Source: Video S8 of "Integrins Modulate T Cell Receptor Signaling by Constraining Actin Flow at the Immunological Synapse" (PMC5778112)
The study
The authors let T cells spread on glass or lipid surfaces carrying an antibody that triggers the T cell receptor (anti-CD3, OKT3), with or without integrin ligands (ICAM-1, VCAM-1). They film actin at the contact face, called the immunological synapse, and test how integrins and the proteins talin and vinculin relate to actin movement and receptor signalling.

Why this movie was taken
It is a control for the talin and vinculin knockdown experiments. The cell is from the human Jurkat T lymphoma line, stably expressing GFP–actin (green) and an empty shRNA vector, so no protein is targeted. The coverslip carries anti-CD3 alone, with no integrin ligand. Single panel, spinning disk confocal, 63x objective; each frame is a rendered stack of three planes 0.25 µm apart. The methods give one stack every 1–2 s for 4 min, beginning at least 3–5 min after cells were added; the exact interval for this file is not stated and no clock is printed. Playback is 20× real time. Scale bar 10 µm.

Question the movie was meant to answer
How does the actin network behave over time in a control cell on anti-CD3 alone, and does its movement, in direction or speed, differ between the cell edge and the centre?

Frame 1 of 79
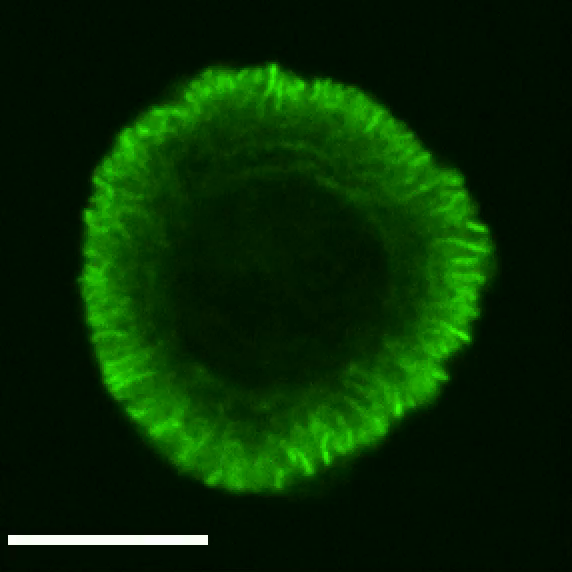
This Jurkat T cell has flattened onto anti-CD3 and built an actin-rich contact face, the immunological synapse. From other work, T cell receptor signalling drives Arp2/3-dependent branching at the rim (the lamellipodium, or dSMAC), with formins adding linear filaments. Polymerization against the membrane pushes the network inward, and just inside, in the lamella or pSMAC, myosin II gathers filaments into concentric arcs and contracts them. The flow disassembles toward an actin-poor centre, the cSMAC. On mobile surfaces it carries receptor microclusters there; here the antibody is fixed to glass, so receptors bound to it probably act as points of drag rather than cargo. With no integrin ligand and with talin and vinculin left intact, the cell offers the baseline: how actin moves when receptor–antibody bonds are its main anchors.

The cell is already well spread, about 21 µm across, and all three zones can be recognised. GFP–actin is densest in a rim roughly 2–4 µm wide around the whole perimeter, so assembly is probably active on every side rather than at one leading edge. Radial ribs in the rim suggest bundles or small membrane folds within the branched meshwork. Faint arcs lie inside the rim on one side, consistent with actomyosin bundles, around a centre largely cleared of actin. A single frame cannot show flow direction or speed.

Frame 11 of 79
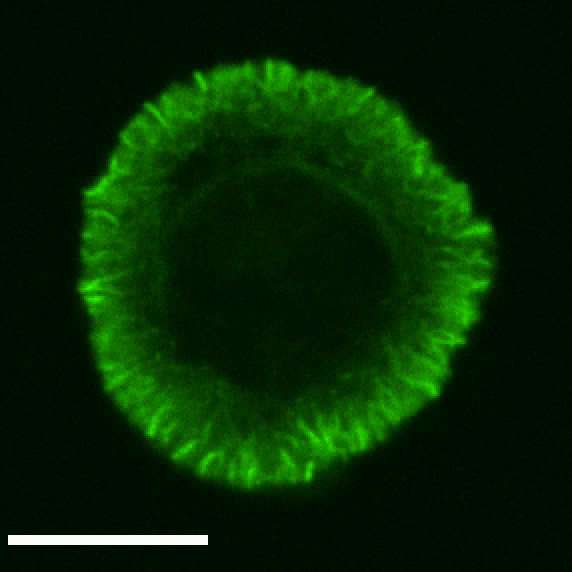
The cell is holding its spread area while its rim actin streams inward on every side. Contact area changes by under 1%, apart from a shallow indentation at one shoulder filling out, yet ribs and mesh move centripetally at about 0.2 µm per frame in the outer rim (0.1–0.2 µm/s if frames are 1–2 s apart). Polymerization at the membrane is therefore nearly balanced by retrograde flow, so new actin feeds the network instead of advancing the edge. The flow slows with depth, to roughly 0.1 µm per frame at the rim's inner border, about 4 µm from the edge, which is where network probably disassembles or meets the slower lamella. In Jurkat cells on anti-CD3, actin likewise slows from about 0.1 µm/s at the edge to near zero at the actin-poor zone [PMC4956410].

In the lamella, the separate arcs seen earlier on one side give way to a single main arc bordering the cleared centre. Their convergence fits centripetal transport, probably with myosin II gathering filaments into a bundle, though some arcs could have disassembled in place. This bundle briefly shows as an almost complete ring, then dims; it sharpens and fades around much of its length as the rim ribs do, so a focus shift is likely and I would not call this assembly and loss.

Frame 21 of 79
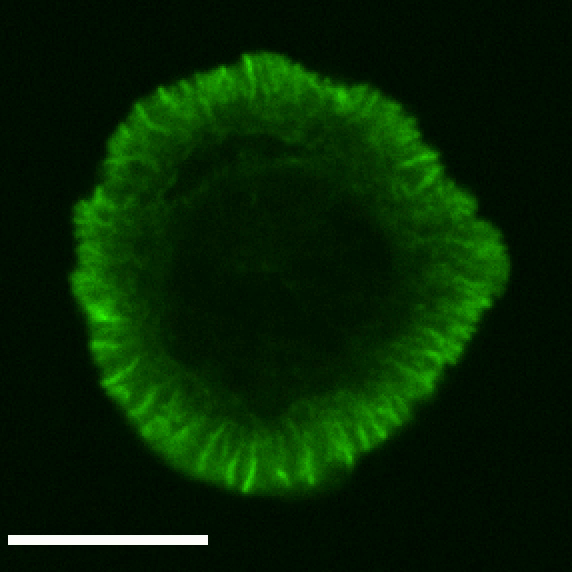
The cell now breaks the balance between polymerization and inward flow locally. On one flank the edge pushes out by about 0.6 µm as a smooth lobe: a faint actin fringe appears beyond the old rib tips, then fills in with even, mesh-like actin and few ribs. This looks like a burst of branched, probably Arp2/3-driven assembly outrunning flow, though weaker flow or a membrane ruffle settling onto the glass would look similar. The edge just beyond it draws in slightly, so protrusion is not synchronized around the rim. Retrograde flow continues on all sides, about 0.18 µm per frame in the outer rim and half that at its inner border, and ribs keep tilting and being replaced as it passes.

Inside, an actin-poor gap between rim and arc becomes more distinct on one side, and the arc then fades into short segments, through disassembly or a focus change. While visible, the arc stays within a few tenths of a micrometre of its old radius. A steady ring could persist while filaments flow through it, so its position alone does not give actin speed; the slowing shows in the mesh that moves toward it.

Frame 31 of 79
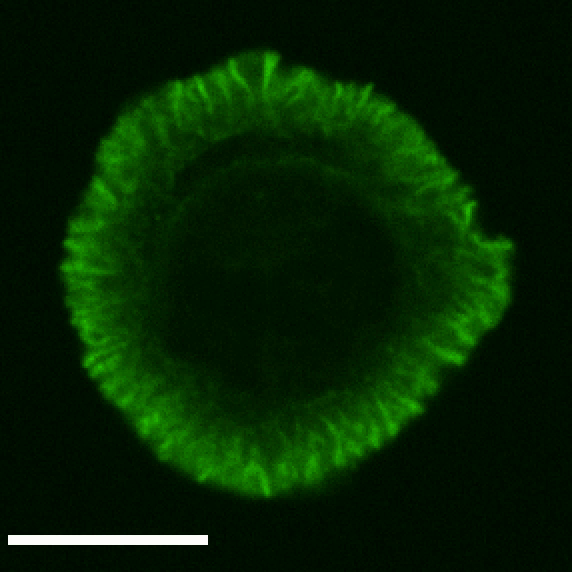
The cell keeps adding actin around its rim while the shape of its edge evolves locally, and its contact is now slowly spreading. Indented margins fill out by roughly 0.5–0.7 µm, whereas the earlier smooth lobe gains ribs and develops a sharp, actin-rich corner beside a notch. Protrusion sites therefore shift, probably as the local balance between assembly and inward flow changes. Near one filling flank, a bent rib appears to separate from the edge while its inner end shifts inward and then fades. This is what retrograde flow followed by disassembly should look like, and the mesh around the whole rim moves the same way, at about 0.18 µm per frame near the edge and 0.08 near the inner border.

The inner arc returns quickly at nearly the same place, borders a clear actin-poor gap, and dims again. Its earlier fading now looks more like a focus change than disassembly. The smooth circle may be a lamellar actomyosin bundle, but it could also be cortex where the thicker cell body rises from the contact. Its near-fixed radius therefore says little about flow; the deceleration of the rim network just outside it says more.

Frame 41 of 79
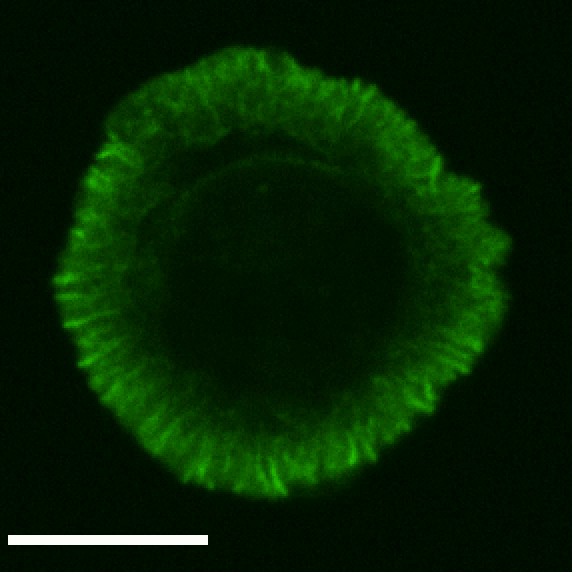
The cell shows clearly, in a single structure, that rim actin flows inward while its edge holds or advances. On one flank, two converging ribs round into a small actin loop that shifts about 1 µm toward the centre, then dissolves into the meshwork. Because the nearby edge creeps outward, whole-cell retraction cannot explain this. The loop covers about 0.13 µm per frame, between the speeds of the mesh around it: 0.17 in the outer rim and just under 0.1 at the inner border, or roughly 0.1–0.2 and 0.05–0.1 µm/s given the uncertain interval.

On the adjacent shoulder, the cell extends a dim fringe by about half a micrometre beyond old ribs, which stay behind and fade as the fringe fills with mesh. This is a second smooth lobe like the earlier one, probably another local burst of branched assembly. Across the cell, the former notch fills and its sharp corner blunts. Such gains have now outweighed losses: the contact is about 10% larger than at the start.

The inner arc stays at nearly the same radius. Filaments within the cleared centre are too sparse to follow, so flow there remains unresolved.

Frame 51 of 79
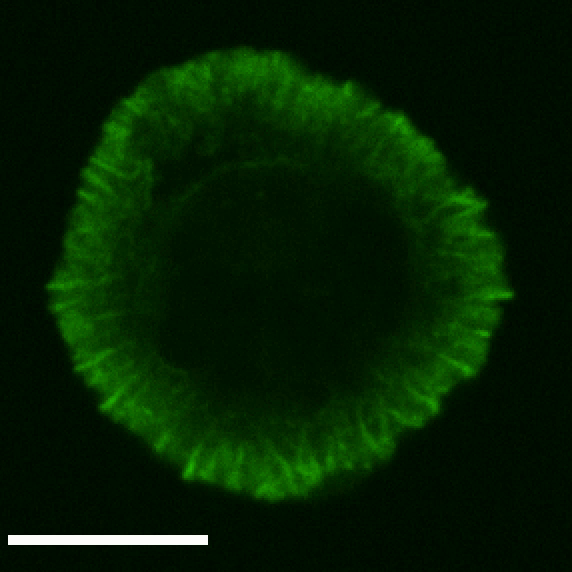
The cell now shows inward actin flow at several places in the rim and just inside it. At the cleft between two lobes, a bright rib leans over and its inner end shifts about 1–1.5 µm centrally, partly sideways, while the outer part dims; it ends as a thin strand joined in a V to a folded rib on the neighbouring lobe. Meanwhile the cleft at the edge shallows slightly, which argues against local retraction, although growth at the rib's inner end could contribute. On the opposite shoulder, the older ribs bend into a hook whose inner side also moves inward, while the former dim fringe gains ribs and denser actin. New assembly is probably pushing older network back, with bundles bending and merging where flows meet.

Beside that hook, a curved strand loosens from the rim's inner border into the actin-poor gap, closes toward a small ring and shifts inward by roughly 0.6 µm before fading. Its pace, under 0.1 µm per frame, is about half that of the outer rim (0.17) and matches the inner rim (0.11). Bundles that have left the dense mesh therefore still drift centrally, more slowly, and probably disassemble there. The inner arc itself hardly moves.

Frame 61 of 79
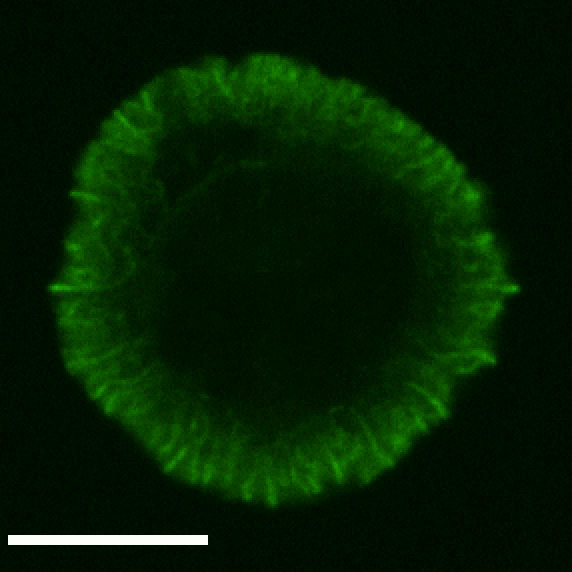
The cell keeps pushing rim actin inward while assembling new network outside it, now clear at a further site. On the lower flank, two actin-rich foci form almost at the edge, then merge and shift roughly 0.4 µm centrally as the margin fills out beyond them, before fading into the meshwork. Forward growth beside a retreating patch again fits retrograde flow rather than retraction, although fresh assembly within the patch could mimic some of the shift. Elsewhere the balance tips the other way: a lobe's margin draws back by about half a micrometre while its neighbours advance.

Nearby ribs lengthen inward, and one acquires a curved inner end. On the opposite side, several thin strands curl along the rim's inner border. Bundles probably buckle there because the network carrying them slows, from about 0.18 µm per frame in the outer rim to 0.10 at the inner border, so that strands are compressed along their length. Crosslinking, myosin contraction or sideways flow could also bend them.

The inner arc dims to fragments near its old radius.

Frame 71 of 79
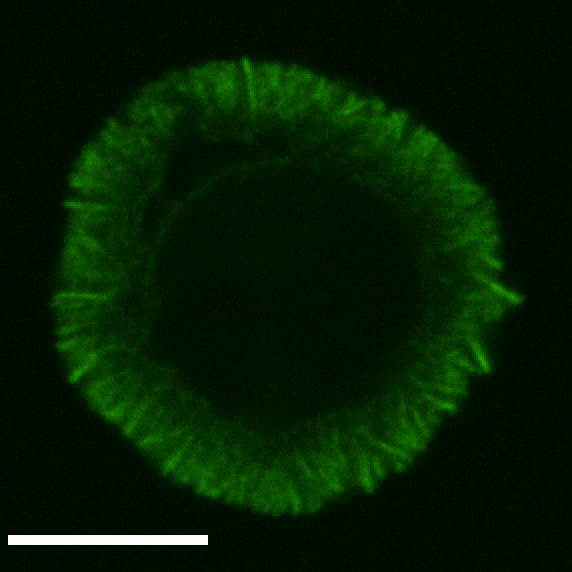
The cell keeps its contact area nearly constant while the rim reorganizes around a few persistent spikes. On one flank, two spike-like ribs persist while their inner parts swing sideways in the same sense. One begins as a hairpin of two strands; it arches, its inner strand dims, and a single oblique rib dominates. Their tips are not fixed: both creep about 0.4–0.5 µm along the margin, opposite to the swing of their inner ends. The tilt therefore probably comes from tips sliding along the membrane while inward flow carries the older parts away, rather than from firm anchorage. Just below, a shallow indentation fills by about 0.5 µm with fresh, ribbed actin.

On the rim outside the actin-poor gap, a straight rib sharpens and reaches about 2.5 µm within several frames. That is faster than the flow around it (0.15–0.16 µm per frame), so bundling of existing filaments, a membrane fold or formin-driven growth is likelier than transport.

The arc and its gap reappear near the old radius. One margin advances by about 0.4 µm while the opposite one draws in as much, yet the arc hardly shifts, so the cell is probably redistributing protrusion rather than drifting as a whole.

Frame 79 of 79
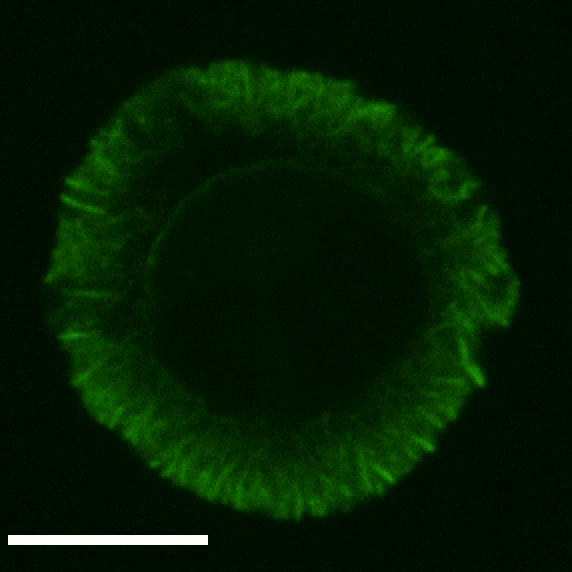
The cell ends the movie still spreading and renewing its rim in local bursts. Around the spike on one flank, it fills in the adjoining margin as a rounded lobe, advancing roughly 1 µm, while the spike's rib disperses into mesh and leaves a small actin-poor pocket. Branched assembly probably drives this, though a settling ruffle could look alike. On the opposite flank, a rib loses its contact with the edge as a dim fringe extends outside it, again fitting inward flow under a non-retracting margin. Beside the lobe, ribs curl into a loop next to a new notch. The neighbouring spike's tip slides about 0.9 µm along the rim as its rib lengthens and kinks.

Assembly falters elsewhere: outside the actin-poor gap, the rim thins to little more than half of the average rim density, and the long straight rib beside it vanishes within a few frames. If assembly at that margin pauses while flow continues, the network would be carried off without replacement.

The arc sharpens near its old radius. Rim flow remains centripetal with sideways buckling, about 0.16 µm per frame near the edge and 0.11 at the inner border, so the network still slows on its way in; filament speed inside the arc cannot be followed.

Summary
In this Jurkat cell, receptor signalling from anti-CD3 sustains an actin ring. From other work, Arp2/3 and formins assemble filaments at the rim, and polymerization and myosin II move them inward. Times are frame numbers; at 1–2 s per frame the movie lasts about 1.3–2.6 min.

The cell begins well spread (frame 1). Rim actin flows inward on every side throughout, so the rim is renewed continuously while the edge holds or advances. Smooth lobes form locally (by frames 21 and 41) and later gain ribs. Single structures make the flow visible (a loop, frames 31–41; a leaning rib and a loosened strand, 41–51; merging foci, 51–61). Strands curl at the rim's inner border by frame 61. By frame 79 a new lobe reshapes one flank, while the rim outside the actin-poor gap thins.

Assembly slightly exceeds inward flow: contact area grows by about 17%, from roughly 350 to 410 µm², a little over half of it by frame 41. The actin-poor centre also enlarges, and the inner arc moves outward by only a few tenths of a micrometre.

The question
The movie answers this for the rim. Actin moves centripetally all round, with sideways tilting and buckling. Speed falls with depth: about 0.18 µm per frame near the edge, 0.16 at 2–3 µm in, and 0.09–0.11 at the rim's inner border about 4 µm in. At 1–2 s per frame this is roughly 0.1–0.2 µm/s falling to 0.05–0.1 µm/s. The slowing, by 40–50%, appears in every sector of the cell, and outer-rim speed also drops by roughly a fifth during the movie. The companion movie of another Jurkat cell on anti-CD3 alone (Video S1) shows a similar profile. Other work on Jurkat cells found a decline from about 0.1 µm/s at the edge to near zero at the actin-poor zone [PMC4956410].

Flow at and inside the arc is not resolved: the arc's near-fixed position does not give filament speed, and the cleared centre offers nothing to track. As a single control, the movie cannot show what integrins, talin or vinculin contribute.

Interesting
1. Smooth lobes appear first as even mesh and gain ribs later (frames 11–31 and 31–51). Branched network may form first and then be bundled. Moderately sure of the sequence, unsure of the mechanism. Test: image Arp2/3 and formin markers together, and inhibit each with CK-666 or SMIFH2 (which also affects myosins).

2. The inner arc is clearest on one side, beside a gap outside which the rim also thins by frame 79; elsewhere the rim fades inward without an obvious arc. Contractility or assembly may be polarized, or the arc may be cortex where the cell body rises. Fairly sure of the asymmetry, not of its cause. Test: myosin light chain imaging, z-stacks or TIRF, and blebbistatin in a photostable form.

3. The GFP–actin signal summed over the contact halves, along a nearly single exponential of about 0.9% per frame. Bleaching is likeliest. Stretching a fixed pool over a larger contact would leave the sum unchanged, so it cannot be the main cause; loss of filaments from the contact is possible. Low confidence in biology. Test: bleaching controls with whole-cell volumes, and phalloidin staining at matched times.

